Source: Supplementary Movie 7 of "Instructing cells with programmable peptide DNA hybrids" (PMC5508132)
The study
The authors attach short peptides to glass coated with alginate, a polymer that resists cell adhesion, through complementary DNA strands, so that a peptide signal can be displayed (ON) or removed (OFF). They test how fibroblasts and neural stem cells respond to these surfaces.

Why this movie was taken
It is part of the description of neural stem cells under constant display of one peptide. The cells come from the spinal cord of newborn CD1 mice and are grown as a neurosphere (a cluster of neural stem cells). The surface presents IKVAV, a peptide found in laminin-1, throughout (label "IKVAV ON"). Single panel, phase contrast, no fluorescent marker, 20x lens, 37 °C. The printed clock (h:min) runs from 30:00 to 48:32 in culture. The caption gives one image every 2 min; the 140 frames of this file work out to about 8 min apart. Scale bar 20 µm.

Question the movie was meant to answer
What do the cells of a neurosphere do between 30 and 48 h on a surface presenting IKVAV, and does the shape or extent of the cluster change?

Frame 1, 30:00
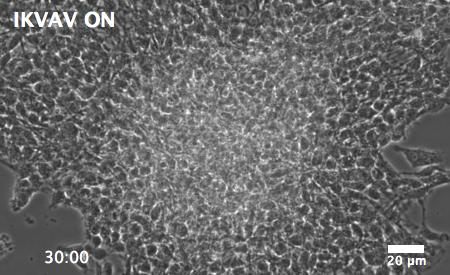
A neurosphere is a cluster of neural stem cells and their progeny, held together by cell-cell adhesion and normally grown floating. These cells come from newborn mouse spinal cord. Whether such a cluster stays a ball or spreads depends on the balance between cells holding each other and cells gripping the surface. Here the alginate coating offers almost no grip of its own, so attachment should rest mainly on IKVAV, tethered through DNA. In other work, this laminin sequence supports neural cell adhesion and process growth, with β1 integrins among the proposed receptors. Because the peptide stays ON, the movie tests what the cells do when that cue is never withdrawn.

At 30 h the neurosphere has already flattened into a broad, crowded sheet that runs beyond the field. Its middle is probably still several cells deep, since outlines there overlap in a bright haze, whereas toward the periphery individual small, closely packed cells can be resolved. The sheet ends abruptly at bare substrate on two sides. On one, elongated cells extend processes over the open surface, as migrating cells or differentiating progeny would; on the other, short lobes of cells protrude. Without markers their identity is open, and one frame cannot show whether the margin is advancing.

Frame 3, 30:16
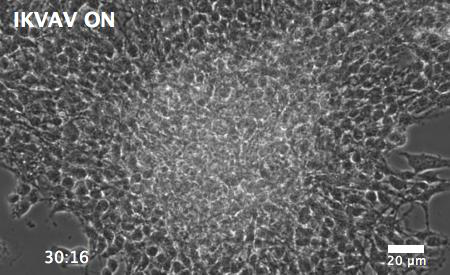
The cells inside the spread neurosphere are moving among one another while the cluster as a whole holds its ground. Over these 16 min the outlines in the crowded interior rearrange so much that most cells cannot be matched from one image to the next, even toward the periphery where single cells resolve. This suggests adhesions between neighbours are being made and released quickly, letting cells slide past one another, probably with some moving up or down through the deeper middle. A slight focus change could add to the reshuffling there, but not easily to that nearer the edge.

The margin is far steadier: the lobes and the elongated cells keep their places and processes apart from a small shift of the view. At the notch beside the elongated cells, one rounded cell now bulges slightly into the open space, too little to call an advance. Vigorous mixing therefore coexists with, so far, no clear net spreading on IKVAV.

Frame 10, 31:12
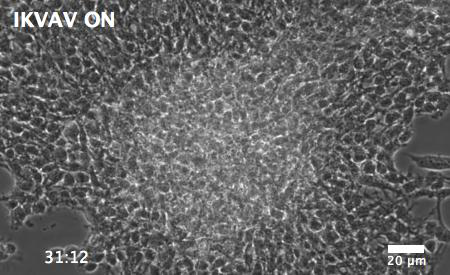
The neurosphere is still mixing internally, but its margin is now remodelling too. Over these 56 min cells advance across one bare area: a rounded cell at a protruding lobe pushes out to the edge of the view, cutting a small notch off from the larger gap, and a second, pointed lobe reaches in beside it until the bay between them fills. Specks on the bare substrate stay in place, so drift of the view does not explain this. Cells probably push out together, gripping IKVAV while holding onto neighbours.

On the opposite side movement is also outward, but less uniform. The tip of the elongated cell and a thin process spanning the lower gap shift outward by about 6 µm, and the sheet edge at the notch follows by about 3 µm, leaving a clear rounded space at the cell's tip. Above it, the drawn-out edge instead pulls back into a blunt lobe of rounded cells. Several bare spaces now have smooth, concave borders, as expected if cohesive cells are under tension between anchored points, though tension is not measured here.

The deep centre persists, so this is reshaping of the margin rather than dispersal of the cluster.

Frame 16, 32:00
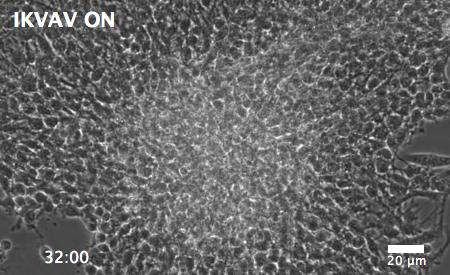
The neurosphere's margin is smoothing itself out by trading a lobe for a filled-in notch. Beside the larger gap, cells close the small notch over roughly the first half hour, while the lobe that had separated it from the gap recedes. By 32:00 the border is flatter, with a short cluster still projecting. From 31:36 this cluster sends out a thin strand, which lengthens until it nearly reaches a rounded cell on open substrate, so it is probably a process exploring from the sheet. The earlier lengthening of the lobe was therefore transient, but cover still grows: the bare area in view falls by about a fifth. Cells apparently grip IKVAV reversibly, and cohesion with neighbours may draw protrusions back.

On the opposite side, the sheet fills the rounded space at the elongated cell's tip, and its rounded cells now lie against it. Thin processes cross the small bare pocket below.

Inside, mixing continues. One large cell stands out as rounded by 31:28, then cannot be followed; division is possible, but no daughters can be identified. The crowded centre persists.

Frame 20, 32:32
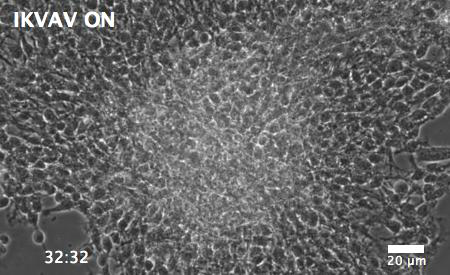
The neurosphere's edge cells are exchanging positions with open space again, closing some gaps while opening others. Beside the larger gap, an edge cell slides into the base of the thin strand and is drawn out into a tapered body by 32:16 to 32:24. The rounded cell seen earlier probably lies at the strand's far end, and by 32:32 it sits close to the tapered cell, about 4 µm nearer the sheet once the shift of the view is allowed for. The tether probably pulled it inward, fitting contractile retraction into the cluster, although partial concealment makes its track uncertain. Just above, neighbours part and leave a small bare pocket, spanned by a stretched cell or process, so the smoothing noted earlier did not last.

On the opposite side, rounded cells fill most of the lower bare pocket, and the sheet advances roughly a cell width along the elongated cell. Yet a pocket crossed by fine processes reopens at that cell's tip. Adhesion to IKVAV and to neighbours therefore appears reversible within minutes. The crowded centre persists and keeps mixing, and the bare area in view stays about the same.

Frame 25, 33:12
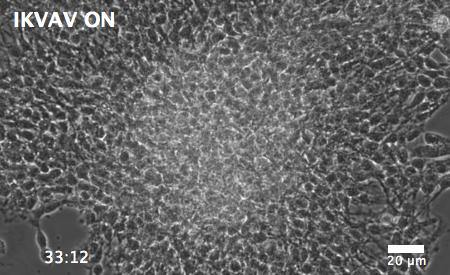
The neurosphere reaches over open substrate with a short chain of cells instead of a single outlier. By 32:40 two rounded bodies sit end to end at the sheet's edge, the outer one about 4 µm nearer the sheet than before, with a fine process trailing outward. By 32:48 both become spindle-shaped, and by 33:04 the outer one has slid away again along a thin strand while the inner one hangs from the sheet as a teardrop. The chain is probably pulled between the cluster and contacts farther out, so retraction into the sheet is not sustained. Just above, neighbours close the small pocket within minutes.

On the opposite side, the pocket at the elongated cell's tip first widens into a rounded opening. A rounded cell then enters it at 32:56, a remnant is left at 33:04, and it is filled by 33:12. Below, a pale area crossed by fine, nearly parallel lines becomes clearer, either processes spanning bare substrate or a very flat cell.

Cells keep mixing around the persistent crowded centre. With IKVAV still displayed, the cluster reshapes locally without clear net spreading.

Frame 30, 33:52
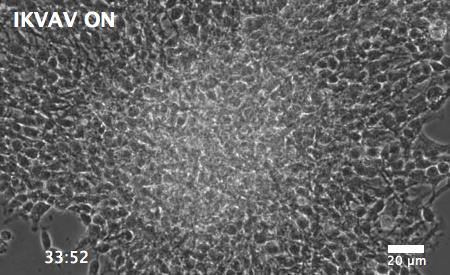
The neurosphere's edge cells are still swapping contacts, and the outlying cells now appear to lose their link to the cluster. A strand to the sheet persists to 33:36 while the bodies round up and overlap, two being visible at 33:20 and 33:36. By 33:44 a gap separates them from a tapering edge cell, and at 33:52 one is spindle-shaped again beyond that gap, probably because the contact released while its grip on the substrate held. A process too thin to resolve could remain.

On the opposite side, the cell jutting into the bare gap withdraws by 33:20. A broad, flat cell or group of cells then borders the gap, which gains a smooth, concave edge by 33:44. Below, cells cover most of the pale, lined area. A bright, ringed body that appeared there at 33:12 is brightest around 33:28 to 33:36 and is still ringed at 33:52. No daughters appear, so a rounded cell lying over its neighbours, or a dying one, is as likely as a dividing cell.

Mixing continues around the deep centre, and these exchanges produce no clear net spreading.

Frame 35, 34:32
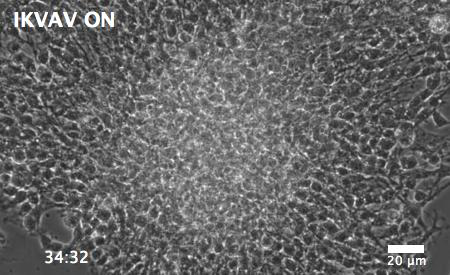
The neurosphere's edge cells have turned an open bay into a nearly enclosed pocket. By 34:00 a teardrop-shaped cell hangs from the sheet on a curved neck, so contact was regained within minutes if this is one of the outlying cells; the neighbouring edge cell may instead have stretched out. The neck shortens by 34:16, while a cell on the opposite flank reaches in from the other side. By 34:24 two cells form a chain from the sheet that continues to that flank. By 34:32 the upper cell has joined the sheet while the lower one holds the bridge, and the pocket is narrower as flank cells bulge in. Cells probably use one another as well as IKVAV for support, and the curved bridge fits tension along linked cells.

On the opposite side of the cluster, a flat cell edge appears in the bare gap by 34:24, and a compact, angular cell occupies it by 34:32. Below, branched processes become distinct over bare substrate. Interior mixing continues around the deep centre, and the bare area in view falls by roughly a fifth, a local gain instead of uniform spreading.

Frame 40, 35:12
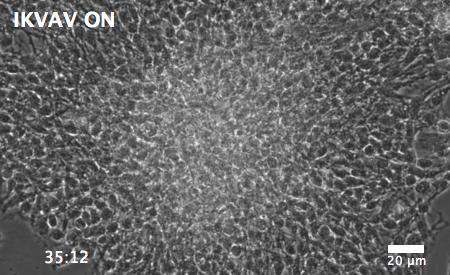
The neurosphere closes its enclosed pocket by moving cells into it behind the bridge. The pocket, about 20 µm across at 34:32, is already narrower at 34:40 as rounded cells bulge in from the inner flank. By 34:48 they occupy much of it while bridge cells thicken the outer rim. Only a pale remnant persists at 34:56 to 35:04, and by 35:12 cells pack the site behind a smoother margin. Because the outer border remains near the former bridge, inward crawling or crowding by sheet cells explains the closure better than the bridge simply being pulled back. The bridge probably gives incoming cells a second adhesive support alongside IKVAV, adding a small, local gain in covered area.

On the opposite side, the compact, angular cell no longer stands out. A broad, pale, faintly textured patch with a smooth border forms there instead, probably a very flat cell, though thinly covered substrate is possible. Just above, slender cells and processes lie roughly parallel. The branched processes farther down persist, and interior mixing continues around the deep centre.

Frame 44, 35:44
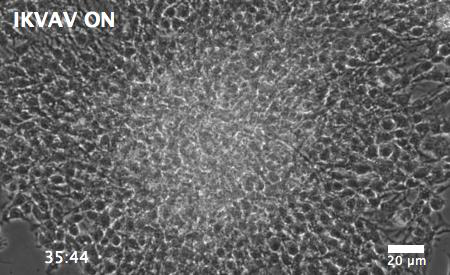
The neurosphere is now gaining ground at both open sides, though still cell by cell. Beside the larger gap, cells move down its flank from 35:20 onward. By 35:44 they cover roughly another cell width, leaving a narrower inlet with a smooth border. Over these 32 min the bare area in view falls by about a quarter. A leaning lobe could still retract, as an earlier one did, so this is not yet lasting spread.

On the opposite side, a rounded cell sits by 35:28 where branched processes met bare substrate, and it stays there as the gap shrinks. Those processes may have provided adhesive support for its entry.

The pale patch above changes outline from frame to frame and ends as a lens-shaped, granular body. This favours a flat cell reshaping itself over thinly covered substrate. Between the slender cells above it, another pale area widens, so opening and closing continue side by side.

The bright, ringed body near that margin has stayed in place since about 33:12. More than two hours is long for the rounding of a dividing cell, so an overlying or dying cell is more likely. The deep, mixing centre remains.

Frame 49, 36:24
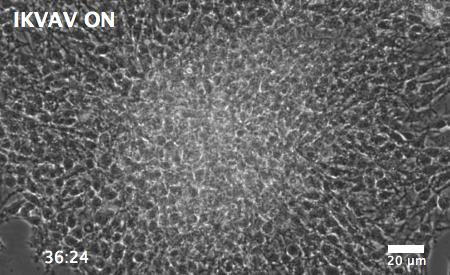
The neurosphere holds its recent small gains while cells near one margin stretch outward. Around the larger gap, the flank does not retract as the earlier lobe did. From 36:00 slender cells or processes arch over the gap's rounded head, fitting tension along a cohesive border, but there is little further advance.

On the opposite side, the lens-shaped body is lost by 36:00 as cells and processes cross its site, and the pale area between the slender cells narrows. By 36:24 more cells there are elongated and point outward, as neural cells do when migrating along neighbours' processes, though a shared path is not shown. Pale spaces remain at the edge of view, and the lower gap keeps a smooth border.

The granular body above that gap flattens with a ringed interior at 36:00, then is no longer distinct by 36:08. This leaves a living cell that spread or was covered as likely as a dying one. The deep, mixing centre persists.

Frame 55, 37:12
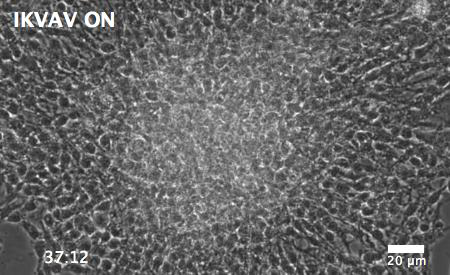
The neurosphere's edge cells are pulling into straighter, stretched arrangements and trading ground, with little net gain. Around the larger gap, the rounded head flattens from 36:48 and is pushed in by a few micrometres, while the flank gives way by a similar amount. By 37:04 the border is angular, and at 37:12 a spindle-shaped cell lines the flank with another across the top. A pale, concave space sits between them and the rounded cells behind, either a thinly spread cell or substrate exposed as neighbours parted. The bare area there ends slightly smaller, so the recent gain is kept. Stretched cells meeting at a corner fit tension between adhesive points, probably on both IKVAV and neighbours.

On the opposite side, the lower gap extends upward by more than a cell diameter along an elongated cell, showing local withdrawal. Above it, slender cells remain roughly parallel and pointing outward. Shared alignment therefore persists while margins move back and forth. The deep centre keeps mixing, without clear thinning.

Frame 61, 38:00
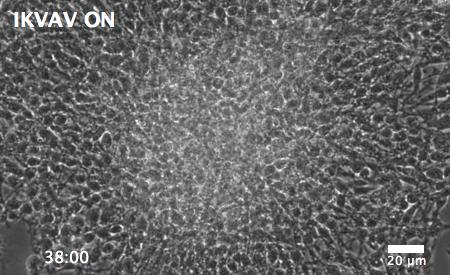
The neurosphere's cells remain unevenly mobile: one at the edge of the deep centre keeps its place for the whole 48 min while neighbours reshuffle around it. Its persistent outline narrows from rounded to oval, so mixing does not sweep every cell along; local adhesion or confinement probably holds it. By contrast, a bright, granular body on the opposite side travels roughly 12 µm outward to the edge of view. It had moved a similar distance the other way between about 35:44 and 36:56, so a cell or debris is being rocked by its neighbours and says nothing about outward flow.

Near the larger gap, a large cell rounds up by 37:20 and shows a paired outline at 37:36, compatible with division, but overlapping neighbours could look alike and no daughters can be followed. The gap's flank regains a few micrometres, offsetting the earlier retreat. Opposite, cells interrupt the gap's upward extension, while farther up a pale area crossed by slender, outward-pointing processes opens. Local gain and loss still balance around the persistent deep centre.

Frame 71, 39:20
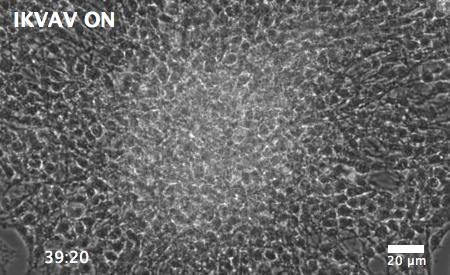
The neurosphere is loosening locally, with cells parting well inside its margin rather than only at its edges. On the side of the elongated cells, a small pale area appears among them by 38:40, then lengthens into a lens about 18 µm long that remains at 39:20. Faint lines inside suggest a flat cell or processes over thinly covered substrate. Its tapered ends, aligned with the slender cells around it, fit neighbours being drawn apart along their shared axis, although a cell spreading beneath them could look similar. A bright body at its inner tip by 39:04 becomes diffuse by 39:20; it may be a cell that rounded briefly, but its fate cannot be followed.

Above, cells partly refill the pale area between outward-pointing processes, and the lower gap's upper end is covered. Around the larger gap, the border rounds off again and creeps a few micrometres over the substrate. The deep centre persists, so opening within the sheet goes together with slight gains at the margin.

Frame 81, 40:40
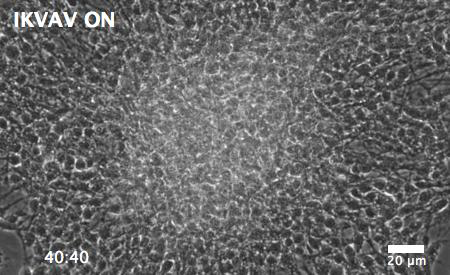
The neurosphere keeps thinning in patches, now on both sides, as cells part and leave processes stretched across the openings. Beside the larger gap, a pale area opens above its border. It fluctuates at first, then from 40:00 stays open, about 15 µm across and crossed by thin, dark processes. Cells there are probably being drawn apart while long processes keep their contacts. The strip of cells between it and the gap holds, and the gap itself narrows only slightly.

On the opposite side, cells quickly cover the lens-shaped opening, so that parting was reversible. Farther up, the pale area among outward-pointing processes widens to more than 20 µm, with branching processes over thinly covered substrate or a very flat cell. The bright body near the former lens becomes compact again by 39:44 before fading.

Mixing continues around the deep centre, which has not clearly shrunk. Thinning is therefore confined to patches of the periphery.

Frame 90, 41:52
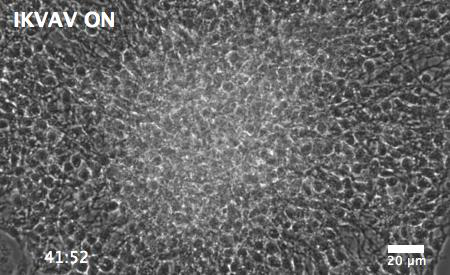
The neurosphere is shifting its thin spots rather than accumulating them: cells cover several openings while others expose a meshwork of processes. On the elongated-cell side, a small pale spot inward of the lower gap widens from about 41:12. By 41:44 it is roughly 20 µm across, with dark, branching processes that persist at 41:52. Cell bodies have probably moved off a layer of processes, although a very flat cell could form the pale floor. Nearby, cells crowd into the gap itself, mostly after 41:28, leaving only a sliver in view.

Just above, slender, parallel cells dominate until about 41:04, then rounded bodies pack that site. This fits cells moving along or over the aligned processes, though a focus shift could change which layer is seen. Rounded cells also enter the upper pale area.

Beside the larger gap, cells cover the opening that had stayed pale, so that thinning was reversible too. The gap's rounded head holds, and the deep centre persists without clear net spreading.

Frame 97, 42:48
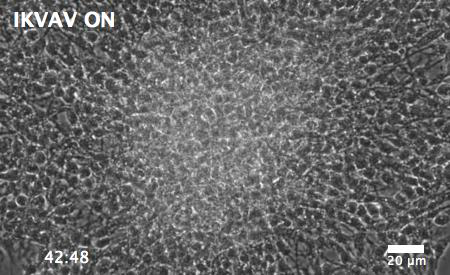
The neurosphere's cells are again parting inside the sheet, here leaving fine strands that suggest they stay tethered as they pull away. On the elongated-cell side, a small pale spot present at 41:52 enlarges by 42:32 into a smooth-floored lens roughly 18 µm long. Short, fine lines fan out from its inner edge, probably retraction fibres or processes still joining separating cells to the substrate or to one another. The opening then shrinks and blurs by 42:48 as cells close in, so this loosening also reverses within tens of minutes.

Nearby, the lower gap regains about a cell diameter, with a rounded cell at its upper end, partly undoing the earlier crowding. Farther up, the pale area reopens beneath a long, straight, outward-pointing process.

Beside the larger gap, the rounded head gives way to a ragged border laced with processes, fitting cells reaching across it, and small pale patches open inward. The deep centre persists, with no clear net spreading.

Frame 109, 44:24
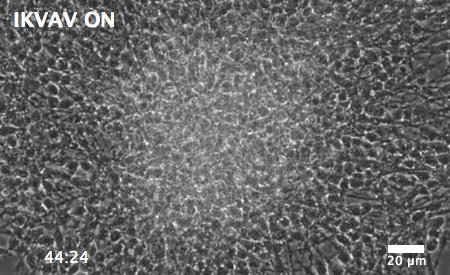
The neurosphere's cells keep parting and closing on the elongated-cell side, but processes outlast many of these openings. The lens that had blurred reopens by 43:04 as an angular space about 12 µm wide, bounded by straight cell edges and one rounded cell. By 43:36 it spans nearly 20 µm with a scalloped border, as expected if cohesive neighbours pull on it. Rounded cells have moved in by 44:08. Just below, nearly parallel dark lines appear by 43:36 and persist to 44:24, when a neighbouring lens about 20 µm long has opened around a straight process. Cells are probably shifting off underlying processes, although a very flat cell could form the floor.

At the lower margin, a smooth-edged opening up to about 15 µm long is present from 42:56, stays clear to 43:52 and closes by 44:16, leaving dark, branching processes around its site. Farther up, slender outward-pointing processes become more conspicuous.

Beside the larger gap, the inward pale patches are covered and the border smooths. The deep centre shows no clear shrinkage, so repeated loosening at the periphery has not drawn it down.

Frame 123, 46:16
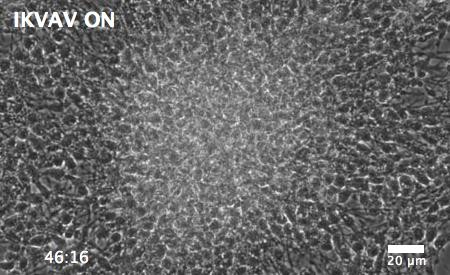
The neurosphere's cells on the elongated-cell side move on and off a set of aligned processes, so one opening shifts and grows before closing. A rounded cell enters the former lens by 44:40. Just below, a pale area with several nearly parallel lines sharpens by 45:04 and merges with a neighbouring opening, reaching roughly 20–25 µm across by 45:36. It shrinks to an angular space about 10 µm wide at 46:00, and cells cover most of it by 46:16. The lines persist while bodies above them change, which favours underlying processes over edges of the moving cells, though ridges in one very flat cell remain possible. Rounded cells line up along the opening's upper border, probably held by neighbours as they shift.

Beside the larger gap, cells now occupy the bare corner left in view, while a sliver of substrate remains on the elongated-cell side. Inward of the covered corner, pale patches come and go until an opening crossed by processes forms by 46:08 to 46:16. Farther up the elongated-cell side, outward-pointing processes persist. The deep centre shows no clear shrinkage.

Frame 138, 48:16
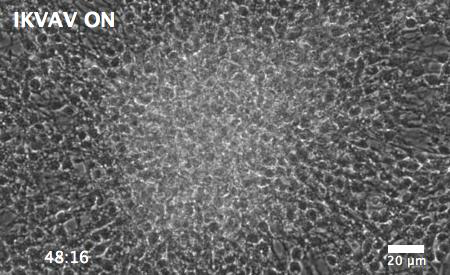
The neurosphere's cells part again on the elongated-cell side, and this opening lasts. By 47:20 they expose a smooth, pale lens about 15 µm wide where dark parallel lines ran at 46:56. It stays roughly that size to 48:16, with processes beside it pointing outward, so its floor is probably a very flat cell or thinly covered substrate. Above it, cells leave more of the aligned meshwork exposed, while the last bare corner below looks covered. On the larger-gap side, by contrast, the opening crossed by processes lasts only to about 46:48; cells then cover it, and small pale patches come and go.

By 48:16 lines of cells and processes run outward from the deep centre on several flanks, including diagonally toward both lower corners. Such radial order fits processes extending from the cluster on IKVAV and guiding cells, but no cell can be tracked along one, and tension could align them too.

The deep centre keeps mixing and is about as broad as before. Over these two hours, with IKVAV constantly displayed, the periphery loosens and turns over; net spread beyond the field cannot be judged.

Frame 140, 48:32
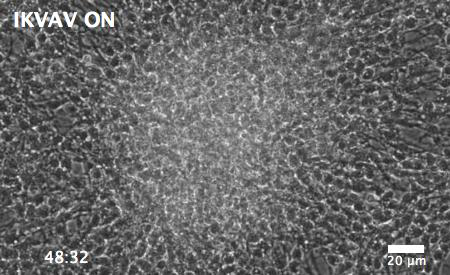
The neurosphere ends the movie still reshuffling its cells between stable patches of exposed processes. On the elongated-cell side, the lens-shaped opening keeps its size of about 15 µm for these 16 min, and two pale patches farther up, between outward-pointing processes, stay open or become clearer. On the larger-gap side, cells leave a pale space roughly 10 µm wide where a smaller patch lay. Below the deep centre, by contrast, cells cover one pale slit while its neighbour persists. Bodies are probably still moving over a longer-lived layer of processes or very flat cells. A ring-like body on the elongated-cell side fades from view, its fate unknown.

The deep centre is as broad as at 30 h, yet the periphery has changed. Cells have covered nearly all the substrate that was bare in view, and they reshuffle more slowly: the cell pattern at the periphery now stays clearly more alike over 8 min than it did in the first hours. Crowding, or firmer anchorage to processes, could slow them. The outward alignment was already present at 30 h and has no clear lasting rise. The cluster has neither rounded up nor detached under constant IKVAV, but this recording alone cannot credit that to the peptide.

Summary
The neurosphere behaves as a cohesive but fluid mass, whose cells grip the surface, probably largely through IKVAV, and one another. At 30:00 it is already a broad sheet with a deep, crowded centre, and bare substrate lies on both sides. Its cells mix throughout, more slowly by the end. At the margin, lobes extend and retract (31:12–32:00), a short chain of cells is pulled between contacts (32:16–33:12), and cells bridge a bay from both flanks and fill it from behind (34:00–35:12).

Beneath this turnover, the periphery creeps outward while the centre stays put. In the first 7 h cells drift outward on average by about 1.4 µm/h on the elongated-cell side and 0.9 µm/h on the larger-gap side; after about 42:40 this falls to 0.5 and 0.2 µm/h. Bare substrate in view shrinks from about 2,600 µm² to 750 µm² by 36:24. The bay beside the larger gap, nearly 50 µm wide at first, is under 20 µm at 36:24, laced with processes by 42:48 and covered by about 46 h. The opposite directions argue against drift of the view.

From about 38:40, cells part inside the sheet, exposing processes in pale patches that mostly close again.

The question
The movie answers this partly. The cells mix continuously, extend processes and gradually cover nearly all the bare substrate in view. Frames 30:00, 33:12, 36:24 and 48:32 show this, so the cluster's extent increases locally, mostly before 36:24. It does not round up or detach. The deep centre keeps its breadth (about 100 µm), and the outward alignment of peripheral cells, present from the start, shows no clear lasting rise.

Total area is unknown because the cluster exceeds the field, and phase contrast cannot measure height, so flattening cannot be judged. This recording has no control of its own. In the paper's two OFF recordings (Supplementary Movies 8 and 9) other clusters pull in over 34 h: bare area in view rises from about 43 to 71% and from 16 to 40%, whereas here it falls from about 7% to almost none. That supports a role for IKVAV in keeping the cluster spread, but the clusters and fields differ and there is one of each.

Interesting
First, fine, aligned processes outlast the cell bodies above them (43:36–45:36). They could form a glia-like scaffold guiding migration. I am moderately sure they persist, but unsure of their identity or role. Sparse membrane labelling with confocal tracking, then nestin, GFAP and βIII-tubulin staining, would test this.

Second, cells bridge a bay and fill it from behind (34:00–35:12), suggesting that neighbours supply footholds where the surface is poorly adhesive. The sequence is clear, but it is one case and its mechanics are a guess. Cutting bridges by laser, blocking N-cadherin or inhibiting ROCK would separate support from tension.

Third, cells flow outward and cover increases while the deep centre stays broad (30:00–48:32). Division or loss of height in the centre could supply them. I am confident of the local gain and the outward drift, but not of the source, since no division could be confirmed. EdU labelling, nuclear tracking and confocal height measurements would distinguish these.

